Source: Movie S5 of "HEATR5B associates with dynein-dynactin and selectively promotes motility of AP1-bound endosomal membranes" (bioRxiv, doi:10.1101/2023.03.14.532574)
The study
The authors look for proteins that bind the tail of the microtubule motor dynein, and test what one of them, HEATR5B (HR5B), does in the trafficking of membranes carrying the AP1 clathrin adaptor, in human cells and Drosophila.

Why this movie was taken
To compare AP1 puncta in live human U2OS cells with and without HEATR5B. Left, control (wild-type) cells, with two cells in the field; right, HR5B KO cells, with CRISPR frameshift mutations in HEATR5B. Both transiently express AP1σ1-RFP (an AP1 subunit; white/grey signal). Spinning disk confocal; the methods give about 17.5 frames per second for this high-speed imaging. Puncta were tracked automatically and tracks are overlaid; printed colour key: red motile, green diffusive, blue confined. Dashed lines are not explained, but probably mark cell outlines. The clock is at lower right (starts at 0 sec); the scale bar length is not stated. The last usable frame has a white background, no cell image and the clock again at 0 sec, so the display changes or restarts within the file.

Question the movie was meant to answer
How do AP1σ1-RFP puncta behave in control and HEATR5B KO cells, and does their movement differ?

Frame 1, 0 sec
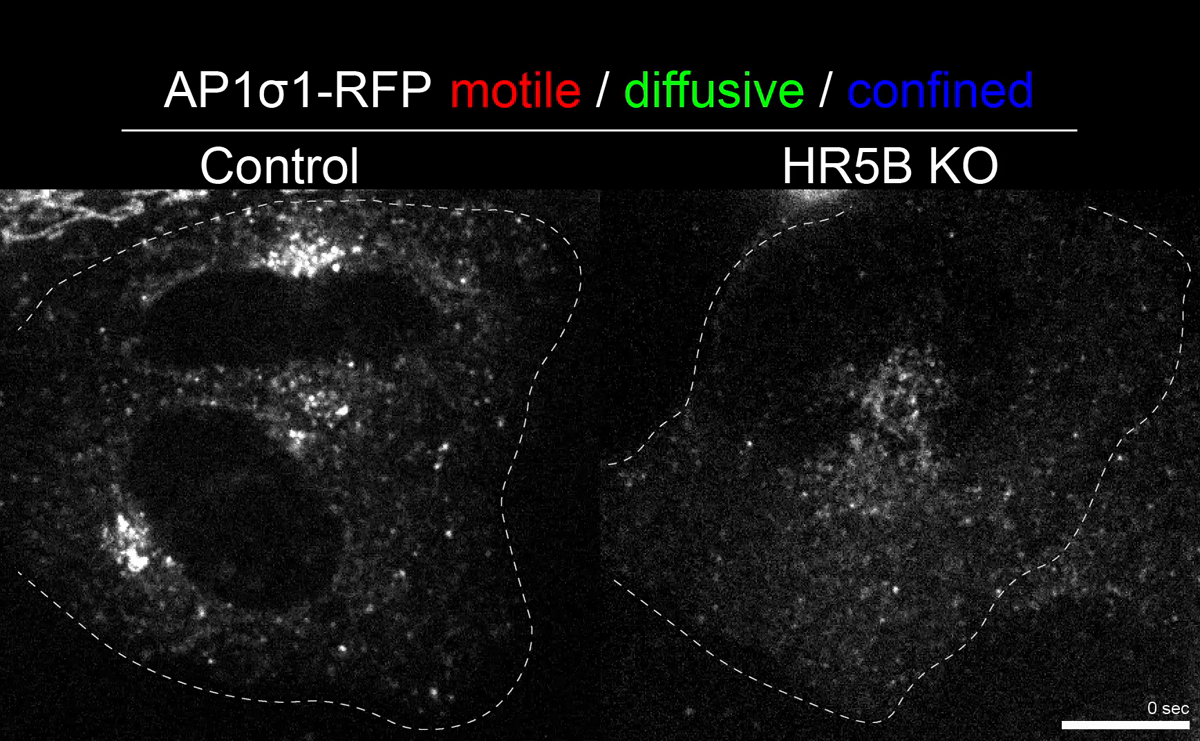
AP1 is a clathrin adaptor that coats membranes at the trans-Golgi network (TGN) and recycling endosomes, where it selects cargo for carriers moving between these compartments. In other work, such carriers travel along microtubules, with dynein pulling toward the minus ends, usually clustered near the nucleus, and kinesins pulling outward. A carrier without an engaged motor would jostle in the cytoplasm or stay tethered. HEATR5B, which this study recovered in a search for dynein-tail binders, could help couple AP1 membranes to motors; losing it tests whether directed runs depend on it.

At time zero, both conditions still recruit AP1σ1-RFP to membranes. In the two control cells, AP1 concentrates in dense, bright clusters against the dark, unlabelled nuclei, probably TGN and pericentriolar endosomes, while separate puncta, likely endosomes or carriers, are scattered through the cytoplasm. The KO cell also keeps a juxtanuclear AP1 population, but it is looser and dimmer, with mostly faint, fine puncta spread over a cytoplasmic haze. HEATR5B is therefore not strictly required for AP1 to bind membrane. The weaker clustering could reflect its loss, but transient expression level or focal plane could explain it equally well. No tracks are drawn yet, so motility cannot be judged.

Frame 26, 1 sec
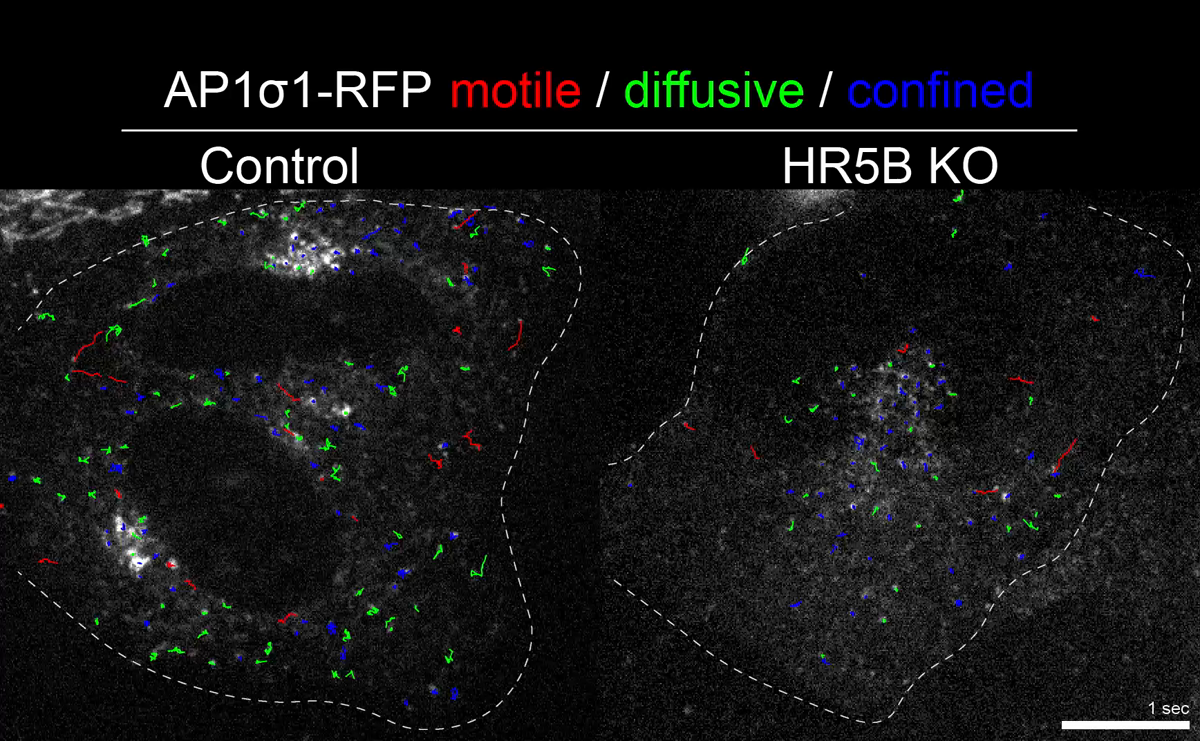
Most AP1 membranes in both genotypes are jostling or held in place, while a minority make directed runs. In the control, confined tracks outnumber diffusive ones in the bright juxtanuclear clusters, as expected if AP1 coats are still attached to the TGN or to endosomes crowded there, while the two classes are about equally common in the surrounding cytoplasm. Two control puncta beside the upper nucleus run persistently for much of this interval, one of them straight away from the central cluster, and their paths converge. Such steady progress fits motors on microtubules better than free diffusion, though which motor is unknown.

HEATR5B loss does not abolish runs: the KO cell has about seven motile tracks, including a long one that starts near the margin and heads inward, while its juxtanuclear AP1 is mostly confined. The control has about twenty, but it contains two cells and more tracked puncta, and the tracks accumulate, so a reduced motile fraction is not yet established. The fading signal, probably bleaching, may also cut some tracks short.

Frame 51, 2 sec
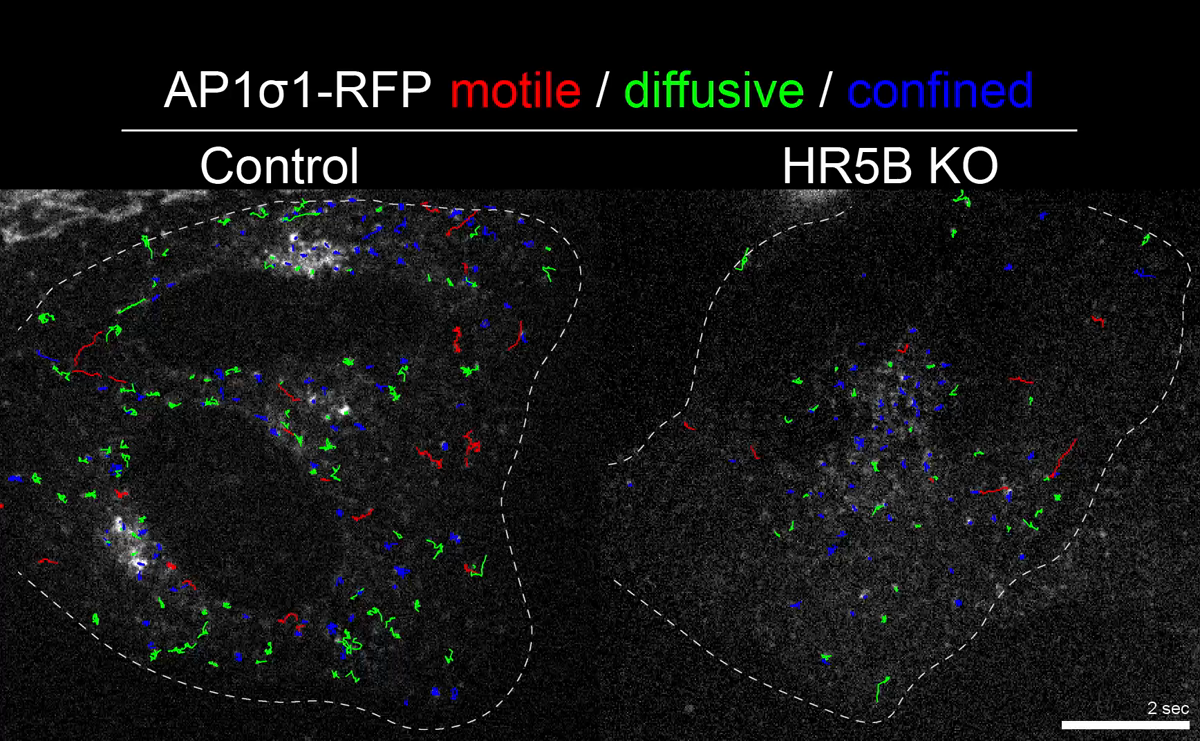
AP1 membranes mostly stay local, but directed movement continues in the control as old runs end and new ones begin. The two long paths beside the upper nucleus gain almost no length, so those carriers have paused, detached or left the tracker's view. About five short motile tracks start elsewhere in the control, and another that had just begun lengthens beside the lower nucleus. Several motile-class puncta away from the nuclei draw bent, folded paths. Reversals between opposing motors or switches between microtubules could produce this, though brief runs mixed with diffusion would look similar. The class is also imperfect: a fairly straight track along the upper nucleus is scored diffusive.

In the KO cell, two runs finish early in the interval. The lateral one moves outward, away from the juxtanuclear AP1, and ends beside a bright punctum, while the marginal one adds about a quarter of its length inward and then stops. Hardly any new runs appear: juxtanuclear AP1 remains mostly confined, and a new peripheral track near the lower tip is diffusive. Runs in both directions mean that transport without HEATR5B is not limited to one polarity. Fewer new runs would fit less frequent motor engagement, but one sparsely tracked, dim KO cell cannot establish it.

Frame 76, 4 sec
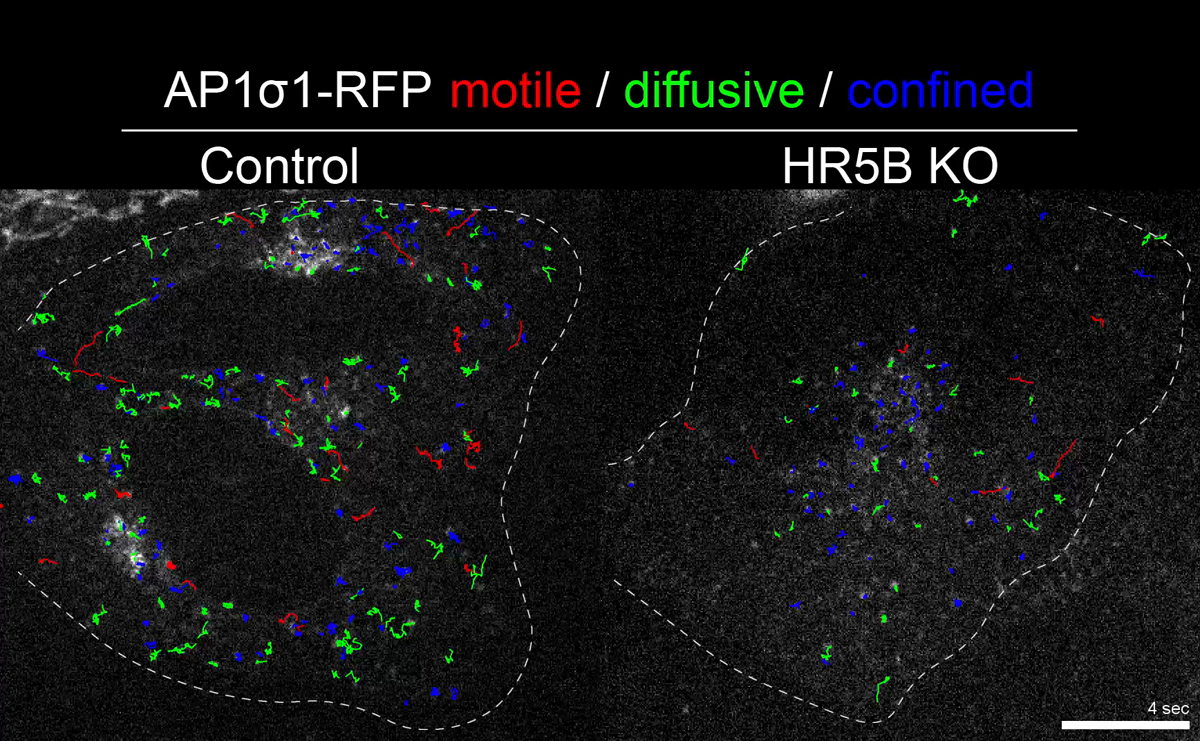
Control AP1 membranes keep beginning directed runs, with about eight new motile tracks. One punctum at the flank of the upper juxtanuclear cluster travels away from the nearby cell margin and past the cluster, covering most of its path in about 0.7 s before it slows. On the opposite flank, another moves from near the cluster out to the margin and along it over about a second. A third sets off from the central cluster and curves along the edge of the lower nucleus late in the interval. Such short bursts between long local phases suggest carriers that engage motors only intermittently. In HeLa cells, early endosomes likewise alternate between runs and rests, mostly moving short distances (PMC3167862). Runs toward and away from the margin fit both motor polarities being in use, but microtubule polarity is not visible here, so neither dynein nor kinesin can be assigned.

In the KO cell, AP1 gains mostly confined and diffusive tracks, with at most one short new motile track by the juxtanuclear population, and its earlier long runs do not extend. The contrast strengthens the case that HEATR5B promotes run initiation, although fewer detectable puncta in a single, dimming KO cell would also yield fewer runs.

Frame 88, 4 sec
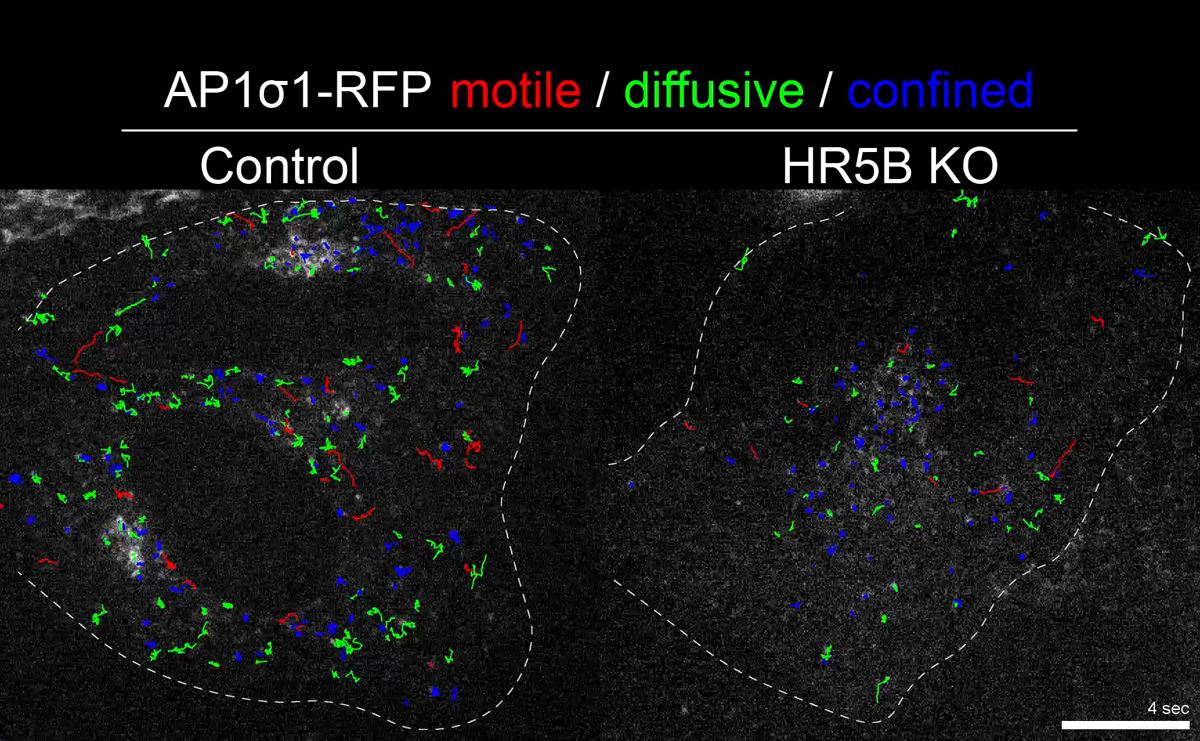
Over about 0.7 s, AP1 traffic is again mostly local, with one clear directed step in the control. The carrier that left the central AP1 cluster keeps going along the side of the lower nucleus, lengthening its path by about half, and stops short of an older motile path farther along that edge. A punctum beside that older path starts a new motile track late in the interval, and a second path creeps along the nucleus next to the dense cluster on its other side. Several carriers moving along the same nuclear edge would fit shared microtubules, although microtubules are not labelled and the nucleus also limits where puncta can go. The other long control runs gain little, consistent with intermittent motor engagement.

In the KO cell, the long marginal and lateral paths do not extend, and juxtanuclear AP1 stays almost entirely confined. One punctum at its edge makes a short, straight motile step away from it. AP1 therefore remains on membranes but rarely travels far, consistent with HEATR5B aiding motor engagement. So few runs in so short an interval add only weak evidence.

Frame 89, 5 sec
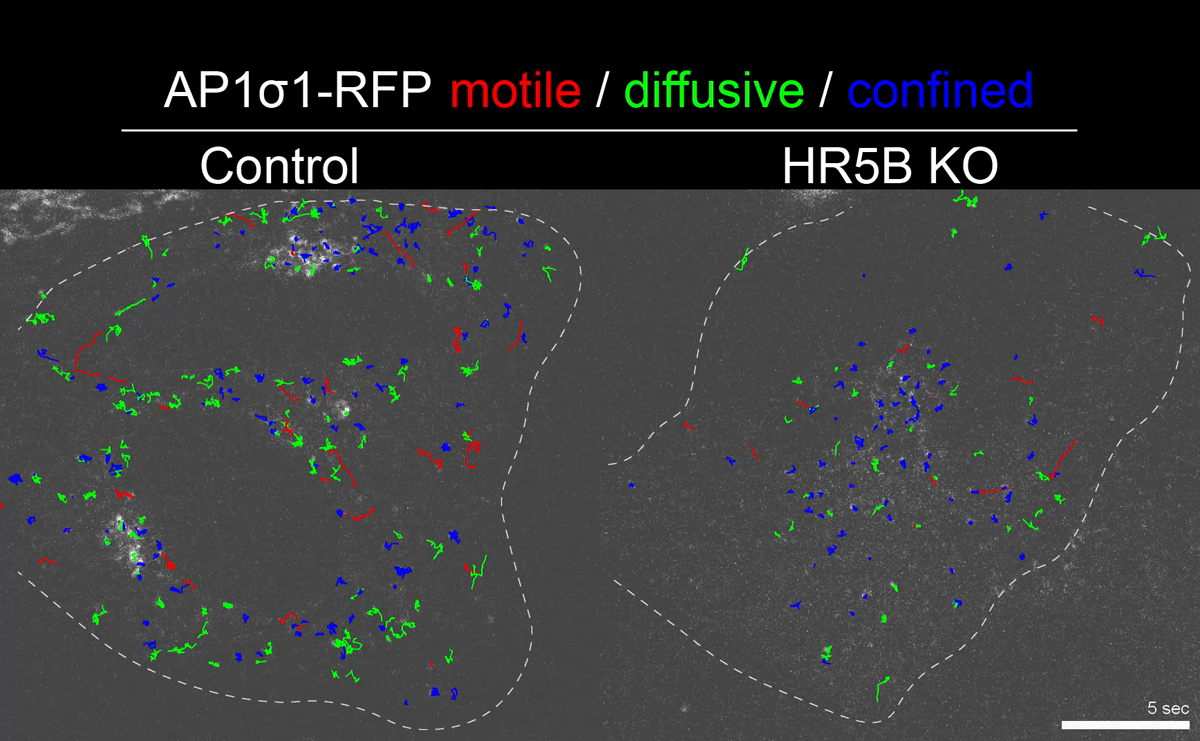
AP1 membranes in both genotypes stay almost in place, as expected because only a single imaging interval, about 0.06 s, separates this view from the last. The established long control paths gain no visible length, but so brief a step cannot tell a paused carrier from one still moving. The KO cell does show a step: the punctum moving away from the edge of the juxtanuclear population advances once more. A nearby track scored diffusive lengthens in a straight line, so the diffusive class may hide some short runs. Most KO confined tracks stay put, which fits AP1 membranes that jiggle while tethered or crowded. The signal floor jumps even outside the cells, which is a display change and makes thin tracks look bolder, not AP1 recruitment.

The accumulated tracks show that HEATR5B loss leaves AP1 on membranes and some runs possible, but with fewer and mostly shorter motile paths than in the control. That supports a role for HEATR5B in motor engagement, probably including dynein. Still, the control holds two cells and more tracked puncta, so the comparison needs many cells.

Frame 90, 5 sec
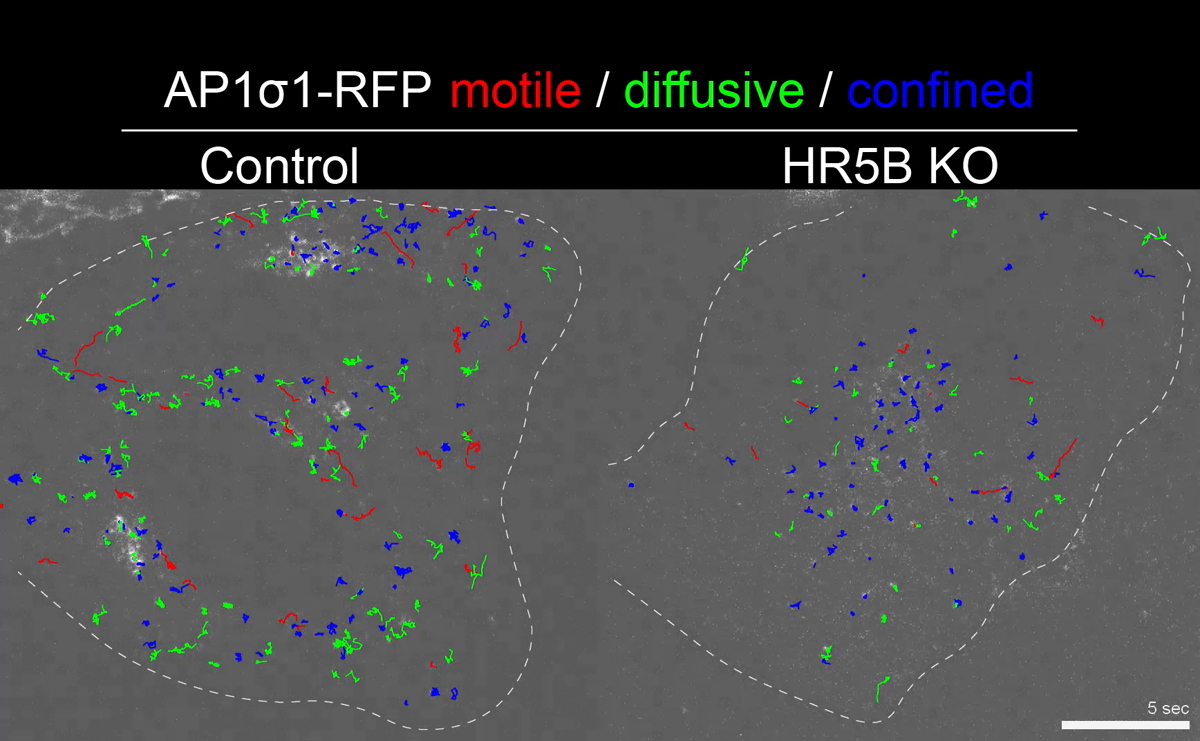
AP1 membranes barely move over another 0.06 s. The long established tracks do not visibly lengthen, but a few small motile tracks begin or add a step: in the control, one starts beside the nuclei and another lengthens near the lower margin, and in the KO cell one within the juxtanuclear population adds a tiny step. The faint KO puncta seem to thin out only because the whole picture is fading toward white, inside and outside the cells alike, so this is not AP1 leaving its membranes.

The tracks now summarize about five seconds. Control AP1 membranes made several long runs, while KO membranes made only a few, mostly short ones, and the KO juxtanuclear AP1 stayed largely confined. Because runs are brief and separated by long local phases, so short a window samples few motor-engagement events per carrier. It cannot tell whether HEATR5B loss makes runs start less often or end sooner, or whether dynein, kinesin or both are affected.

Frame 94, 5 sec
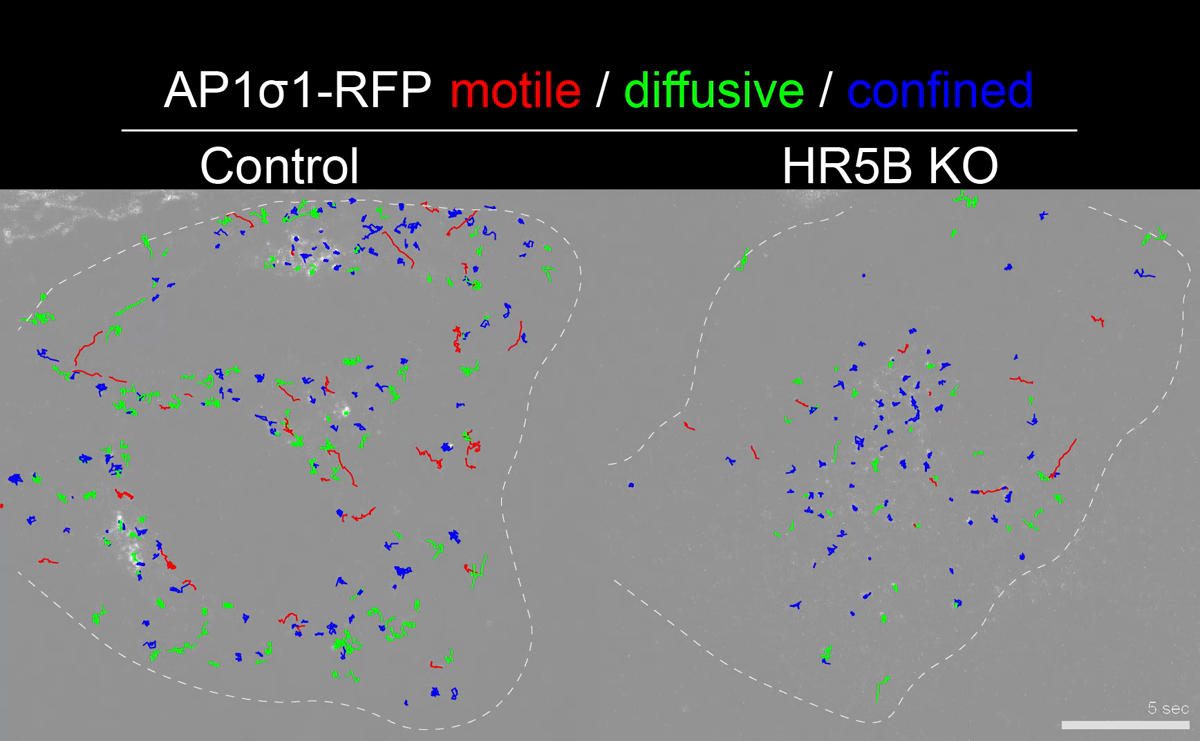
AP1 membranes stay mostly local over about 0.2 s, while the tracker keeps recording small steps as the picture fades further toward white. In the control, two short motile tracks lengthen, one from the older path beside the lower nucleus and one near the lower margin, so some carriers are still engaged with motors. In the KO cell, the outward-moving punctum beside the juxtanuclear population adds a little, but no new run begins.

The accumulated KO tracks also show where transport survives. Most of the dozen or so motile AP1 paths lie around or outside the juxtanuclear population, whereas the AP1 within it is mainly confined. Control motile paths also lie mostly outside the dense clusters, so this placement is not special to HEATR5B loss. It may reflect that carriers free of the TGN or crowded endosomes engage a motor more easily, and that in the KO another adaptor or a kinesin can still serve them. Dense, dim puncta are also harder to link into long tracks, so the tracker could exaggerate this pattern. One KO cell cannot separate these explanations.

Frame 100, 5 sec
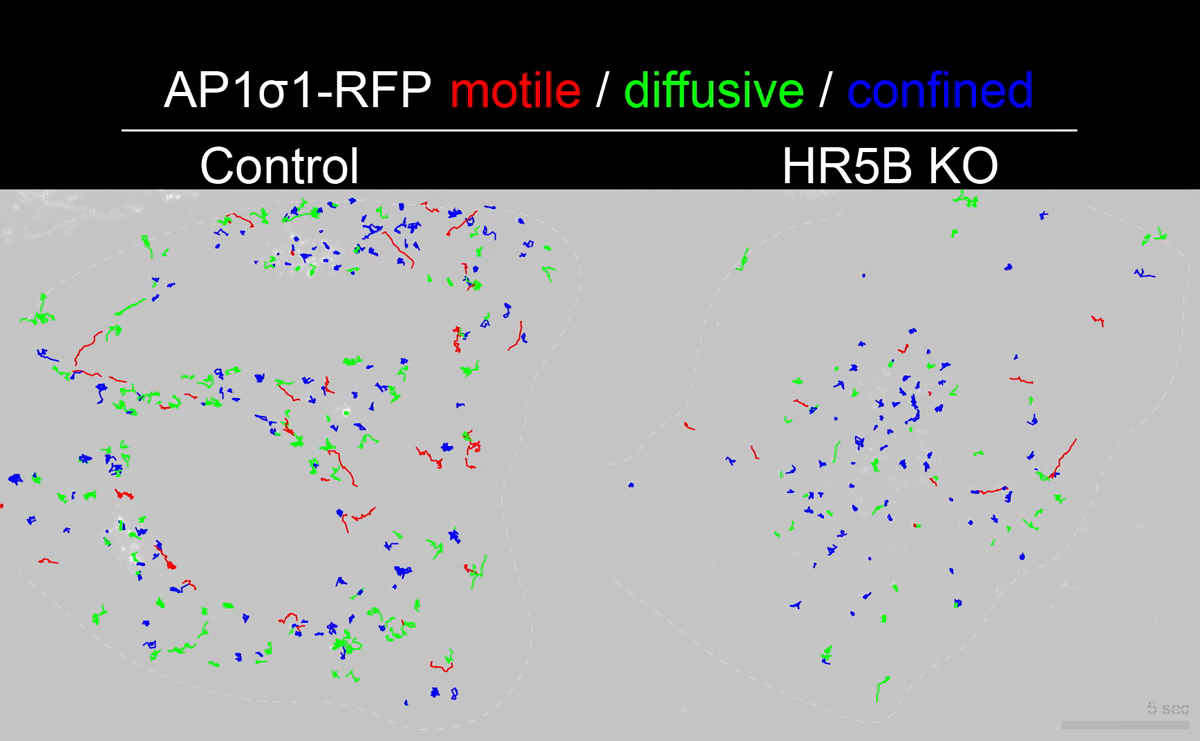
Control AP1 membranes resume visible directed steps, while KO AP1 stays almost still. Over about 0.3 s, a punctum beside the lower nucleus extends a short, fairly straight motile path, another advances along that nucleus next to its dense juxtanuclear cluster, a third lengthens near the lower margin, and about three new short motile tracks begin elsewhere. KO motile tracks gain almost nothing. Brief starts scattered among stationary neighbours again suggest carriers that catch motors one by one rather than a cell-wide change. The near disappearance of AP1σ1-RFP puncta comes from the fading display, not from coat loss.

With the cells faded, the tracks stand out as a map of the recording. Control tracks ring the two nuclei with a mixture of confined, diffusive and motile AP1, whereas confined tracks dominate the central part of the KO cell. If AP1 carriers without HEATR5B simply lost their motors but floated free, more diffusive tracks might be expected. The excess of confined ones hints instead that many KO membranes stay tethered to the TGN or endosomes, or are hemmed in by the crowded cytoplasm. That is a guess from one KO cell, and dim puncta followed only briefly could also be scored as confined.

